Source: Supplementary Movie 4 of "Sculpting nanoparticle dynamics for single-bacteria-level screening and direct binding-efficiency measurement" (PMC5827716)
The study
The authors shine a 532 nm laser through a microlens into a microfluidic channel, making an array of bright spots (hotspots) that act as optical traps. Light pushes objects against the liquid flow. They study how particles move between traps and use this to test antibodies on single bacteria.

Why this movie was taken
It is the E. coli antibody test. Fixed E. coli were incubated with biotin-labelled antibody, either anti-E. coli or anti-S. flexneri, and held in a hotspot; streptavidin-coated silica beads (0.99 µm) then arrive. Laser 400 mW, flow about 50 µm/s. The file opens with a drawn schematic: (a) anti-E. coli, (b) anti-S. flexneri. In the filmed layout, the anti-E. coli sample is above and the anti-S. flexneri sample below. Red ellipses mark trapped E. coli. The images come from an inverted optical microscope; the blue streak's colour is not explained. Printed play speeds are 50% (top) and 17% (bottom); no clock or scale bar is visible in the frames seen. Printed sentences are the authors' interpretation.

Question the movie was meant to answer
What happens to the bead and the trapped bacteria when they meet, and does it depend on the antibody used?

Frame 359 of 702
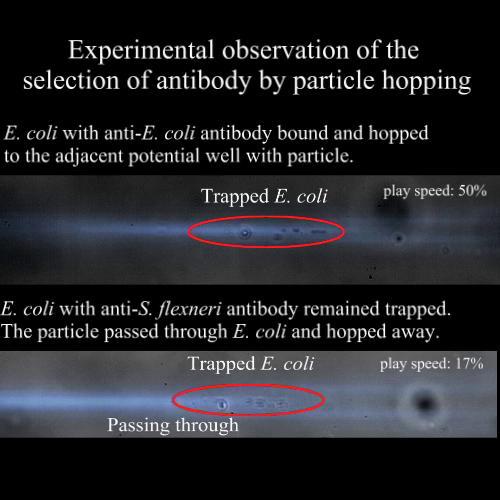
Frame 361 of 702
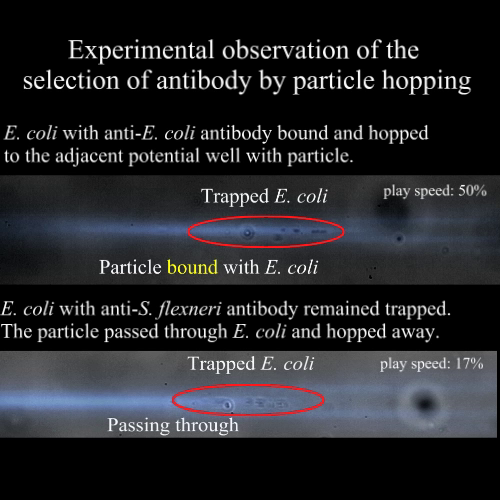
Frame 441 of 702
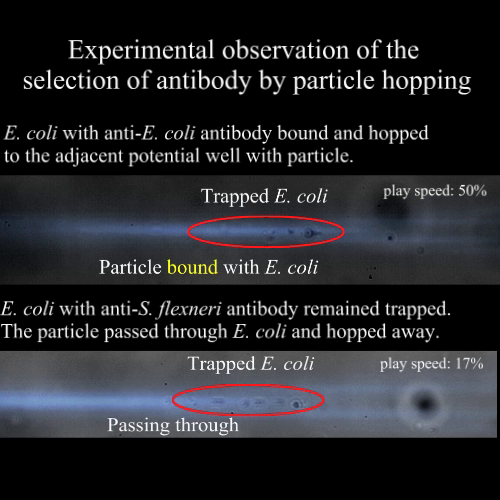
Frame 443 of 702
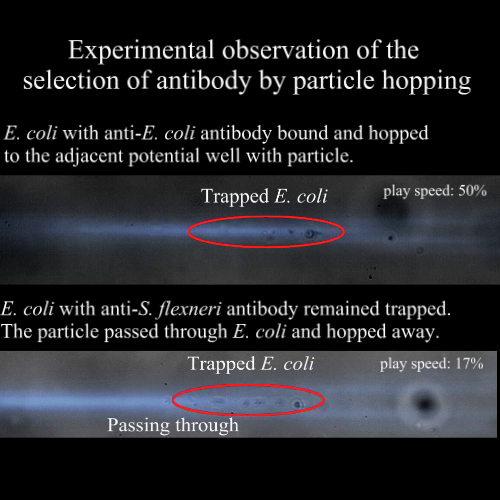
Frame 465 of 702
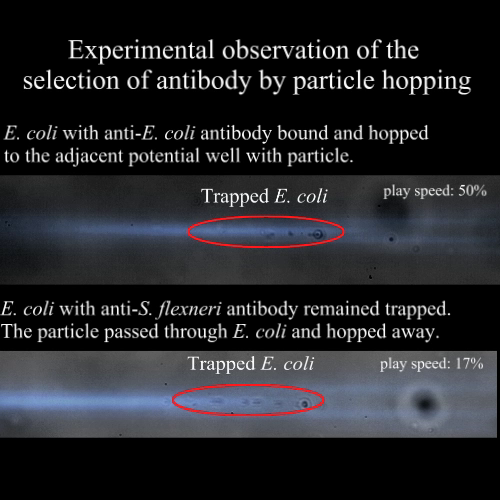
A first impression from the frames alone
The presumed captured cell rides ahead of the bead, where a loose tether facing the flow would not be expected to hold it. Seen: a dark body in the bead's path stops being separate around frame 359, a dark nub appears on the leading rim and travels with the bead for about two bead widths, and the bead is later lopsided with the bulge again on its leading side. Established: light pushes against the flow, and a cell's low refractive index gives it a weaker push than silica, so a cell on a flexible link should be swept to the trailing side; a free one-micrometre bead also reorients by rotational diffusion within seconds. Inference: a persistent leading position suggests either a stiff, many-bond contact or an unbound cell pushed, or held in light focused by the bead. The geometry could therefore separate antibody capture from optical carriage.

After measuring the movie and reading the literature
Captured bacterium may ride bead's leading side
In 2 of 2 filmed beads labelled as bound, a small dark bump that is probably the picked-up bacterium sits for stretches on the side leading against the flow, but nothing filmed tests whether bonds, light or bead optics put it there.

No filmed control separates antibody bonding from optical holding: uncoated or blocked beads at this contrast and a laser-off release are missing, so the reader's interpretation cannot be decided here.

The geometry is partly real. Light pushes right and flow runs left, as printed in Movies 1 and 3. In bead-centred images the darkest rim point of the Movie 4 top bead leads in 11/11 sampled frames of 359-379 and 36/36 of 631-701. Between these, 381-475 is confounded by other cells, 505-567 was mis-centred, and the ring looks nearly even around 539-563, so the nub is seen in two stretches, not continuously. Pick-up starts earlier than stated, near 347-353, when one of two spots ahead goes missing; the patch met near 359 appears to re-emerge behind the bead.

In Movie 5 the bound-labelled bead shows a leading nub at 12-28 degrees in 117/117 frames of 391-625, but only 3/6 in 357-367. The two unbound-labelled beads lead in about 75/138 frames, without a stable leading angle. So the score is 2 of 2 bound against 0 of 2 unbound.

Several results weaken this. Nub depth relative to bead contrast overlaps between groups. Unbound beads were sometimes fixed at a trailing angle. They also carry leading crescents of their own. Two cruder asymmetry measures disagree in some windows.

My reading, about 50%, is that the nub is a cell picked up on the leading face because the bead overtakes slower cells, and kept there at least partly by light the bead focuses forward. What is seen is the missing spot, the nub and its angle; that it is the cell, and what holds it, is inference. The source paper reports a forward trap only for bead pairs. A stiff bond alone would not fix direction, since a rigid pair can turn, so the reader's choice between stiff bond and optical holding is not clean. Bead optics is the strongest rival, about 30%.

The need for antibody rests on the paper's counts, 93% against 3% hopping for E. coli, which oppose pure optical carriage. Fig. 5e already displays the nub, labelled E. coli 1; Supplementary Fig. 11, the text and the review passages read do not discuss its side. Searches found no paper using pair angle this way. This is a modest, unproven detail of an event already reported.

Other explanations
(a) Bead image asymmetry, about 30%: both unbound beads show a leading bright crescent and thicker right-hand arc, and normalised nub depth overlaps between groups. Against: only bound beads have a stable leading dark point; the late nub is dark in all colour channels.
(b) Stiff many-bond contact alone, about 10%: many bonds are plausible, but a rigid pair can still turn, so an aligning torque is needed (inference). By the standard formula a free 1 um sphere diffuses rotationally at about 1.3 rad2/s, over 90 deg rms in Movie 5's 391-625 if that lasts 1-2 s (frame time uncertain); seen, 12-28 deg. An image artefact would be equally fixed.
(c) Overlap with a passed cell, the x~390 particle, or unclear, about 10%: could affect 611-649; less likely for 359-379 and Movie 5.
The premise that a loose cell must trail fits the paper's unperturbed forces (20 pN polystyrene bead, 1 pN cell, 0.5 pN drag) but ignores light refocused by the bead.

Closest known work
Nearest paper opened: the source, PMC5827716. Same: bead-bacterium pick-up, the nub drawn in Fig. 5e, and a bead-focused forward trap for bead pairs. Left as new: only the measured leading angle in 2 of 2 bound-labelled beads. PMC6911073 (opened, passages): aligning rod-shaped E. coli with tweezers; no bead pair. PMC6414671 (opened): author correction, irrelevant. Not opened, abstracts only: PMC13702230 (microlens-induced secondary wells for dual-particle trapping; no antibody pair) and PMC6107043 (optically bound pairs; no cells). My searches found no paper using pair angle to tell bonding from optical carriage; the searches cover titles and abstracts only.

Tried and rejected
A check (first-harmonic asymmetry) and a check (lead-minus-trail): partly contradict the nub (numbers above); set aside because the beam gradient and centring drift dominate. A check: late Movie 4 windows pointed to -89 to -134 deg but were mis-centred by about 3 px; redone in a check. Windows 303-311 and 505-567 stay mis-centred even in a check and are not used as support. A check crop missed the region; a check gave no output.

